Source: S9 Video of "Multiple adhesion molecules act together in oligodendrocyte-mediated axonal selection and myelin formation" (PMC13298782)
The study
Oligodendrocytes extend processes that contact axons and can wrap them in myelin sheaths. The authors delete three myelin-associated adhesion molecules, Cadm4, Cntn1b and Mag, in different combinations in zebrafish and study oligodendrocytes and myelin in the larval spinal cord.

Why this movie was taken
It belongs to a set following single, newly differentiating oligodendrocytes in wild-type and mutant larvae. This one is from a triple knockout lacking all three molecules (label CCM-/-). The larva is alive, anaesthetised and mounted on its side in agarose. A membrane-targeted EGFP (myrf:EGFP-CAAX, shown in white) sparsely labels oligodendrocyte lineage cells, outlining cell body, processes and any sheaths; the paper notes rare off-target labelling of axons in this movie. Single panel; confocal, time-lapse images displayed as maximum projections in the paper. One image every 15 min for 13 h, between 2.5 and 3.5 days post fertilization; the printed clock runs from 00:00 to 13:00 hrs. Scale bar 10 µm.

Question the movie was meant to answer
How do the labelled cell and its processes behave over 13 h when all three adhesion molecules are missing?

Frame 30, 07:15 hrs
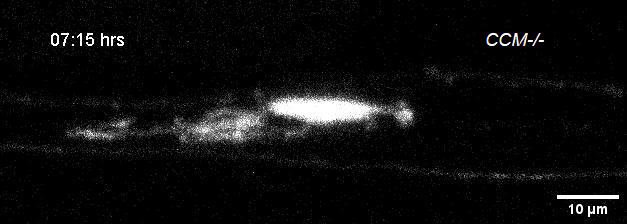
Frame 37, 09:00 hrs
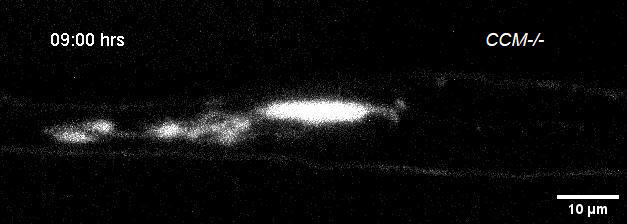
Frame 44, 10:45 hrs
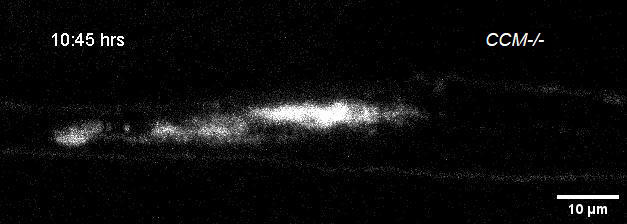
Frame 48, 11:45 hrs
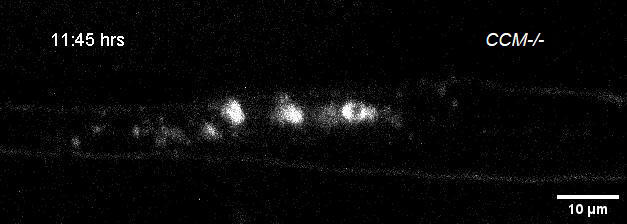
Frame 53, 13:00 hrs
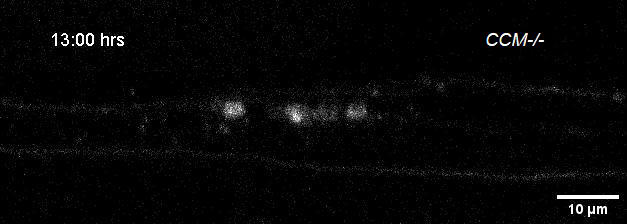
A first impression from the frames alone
The dying oligodendrocyte lengthens along the tract before it fragments, instead of rounding up. Seen: up to 10:00 the soma is a smooth spindle. From 10:15 to 10:45 diffuse membrane reaches several micrometres beyond the old front fork. From 11:00 to 11:30 the rear end also draws out, so the irregular cell-body profile spans very roughly 1.5 times its former length. By 11:45 it has split. Established: apoptotic cells in culture usually contract and round, although some send out long or beaded membrane protrusions before breaking up. Inference: neighbouring axons may confine the dying cell to a longitudinal channel, or residual attachments may hold its ends while the cortex fails. This cell may therefore still have had firm attachments near its soma even though no mature sheath formed.

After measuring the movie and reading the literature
Dying oligodendrocyte stretches modestly, then breaks in line
One dying myelin-forming cell in a mutant zebrafish did not round up but drew out by about a third along the cord, mostly at one end, before breaking into a row of pieces; the only other filmed dying cell also did not round up but did not stretch first (1 of 2), and living cells change length by as much.

A newly differentiating oligodendrocyte lacking Cadm4, Cntn1b and Mag withdraws its processes and dies on film. The first reader noticed that the cell body seems to lengthen along the cord before breaking, rather than rounding up. Two dying cells could be compared: neither rounds up (2 of 2), and only this one lengthens first (1 of 2). Why it lengthens cannot be tested in these films, which lack nuclear, axonal, caspase or phagocyte labels and z-stacks.

The lengthening is there, but smaller and more lopsided than described. Along a narrow lane through the soma, length is 17-19 µm from 08:45 to 09:45 and 23.6-25.7 µm from 11:00 to 11:30, mostly 1.3-1.4-fold. Nearly all the bright gain is at the rear, where the edge moves about 4 µm between 10:45 and 11:00. At the front there is only a dim haze 4-5 µm past the old fork. A bead on a neighbouring axon stays within 3 px up to 11:00 and then shifts up to 6 px the other way, so drift does not explain it.

Is the new length soma, or arbor overlapping in projection? The patch fills on the soma's own axis, the arbor just below does not fade at that moment, the core dims and the profile thins. A rounded 4 µm body remains beyond the old rear edge to the end. But the same lane read 24-28 µm around 07:30-08:15, when an arbor blob merged with it, and at a high threshold no lengthening is seen because the body is already splitting. Redistributed soma is the better reading; overlap remains possible.

Living cells vary as much: a surviving triple-mutant cell ranges from 12.6 to 21.3 µm. The dying cell in S8 stays at 19-22 µm until it breaks up; only its faded remnant spreads a little.

The proposed cause, confinement by axons or firm end attachments, therefore has no direct support. No tether is resolved, and a spindle that breaks in place leaves a row of pieces anyway. I favour ordinary disassembly of an elongated cell with one large rearward protrusion. Cell death is the authors' conclusion; apoptosis is not demonstrated.

The source paper reports fragmentation of the cell body and prints the stretched profile in Fig 3A without remark. Oligodendrocyte-lineage cells are known to disintegrate in zebrafish cord lacking target axons, and protrusions that shear into apoptotic bodies are known in cultured monocytes. What is left is one measured case, of modest interest.

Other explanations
1) Projection overlap or relocation of inner-arbor membrane onto the soma lane: about 25%. For: a bright arbor lies directly behind; blobs at x 234-260 merged with the lane in frames 31-35; maximum projection. Against: the new patch lies above the arbor, the arbor below does not dim at frame 45 (though it fell from 90 to 76 in frames 42-43), and the soma core dims. Needs z-stacks; not runnable. 2) Active confinement by axons or retained end attachments (first reader): about 10%. For: fragments line up with the tract. Against: no axon against the soma is labelled, no tether is resolved, the bright front edge does not advance, and S8 does not stretch; a spindle breaking in place gives a row of pieces without tethers. Untested. 3) A phagocyte squeezing or pulling the cell: about 5%. Abrupt dimming between frames 47 and 48 (lane total 554 to 375 thousand) is compatible; no phagocyte label. 4) Drift, focus or display alone: under 5%; bead x shift is small and in the opposite direction. Separate caution, ordinary length fluctuation: the surviving CCM-/- cell (S5) ranges 12.6-21.3 µm and the cntn1b-/-mag-/- cell (S7) 15.4-21.1 µm in frames 1-40 at level 150, so magnitude alone does not mark dying; what differs here is the timing with break-up.

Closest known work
PMC13298782 (source, opened): same cell and its fragmentation, with the stretched frame printed; soma length not reported. Nearest outside paper, PMC5055324 (opened, passages): zebrafish spinal-cord oligodendrocyte-lineage cells in kbp mutants lacking target axons die with process disintegration, debris and loss of cytoplasm; same tissue and a similar stage; no soma elongation in the passages read. PMC4490561 (opened, passages): apoptotic monocytes in culture send out beaded protrusions up to eight times cell length, which shear into 1-4 µm bodies; same in that a dying cell extends before fragmenting; differs in cell type, culture, and thin multiple strings rather than one thick extension. PMC8335399 (opened, passages): review of premyelinating oligodendrocyte loss, likely apoptotic; no dying-soma shape in the passages read. PMC10198724 and PMC7525521: search results only, not opened. Left as new: one measured case of modest, mostly one-ended lengthening of an oligodendrocyte soma just before break-up in vivo.

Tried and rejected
Largest-component lengths at low thresholds merged soma with arbor and could not be used. A first kymograph used a lane too low for the soma and was replaced by one centred on the soma. Axon-based drift failed on the lower-left axon at frames 33-34 (24 and 10 px, mismatched peaks) and was replaced by bead matching, whose y values are erratic and whose correlation is poor at frame 48. Peak-normalised envelopes in S8 jump because arbor brightness lies near the cut-off, so the S8 verdict rests on the opened ellipse fit. In the wild-type cell (S6) length ratio is 1.8 at level 150 but 1.22 at level 200, so process merging inflates the former. 'About 1.5x' was rejected as too high for most measures. Seven literature searches returned no title or opening on dying oligodendrocyte soma elongation; limited to titles and abstracts of openly licensed papers.

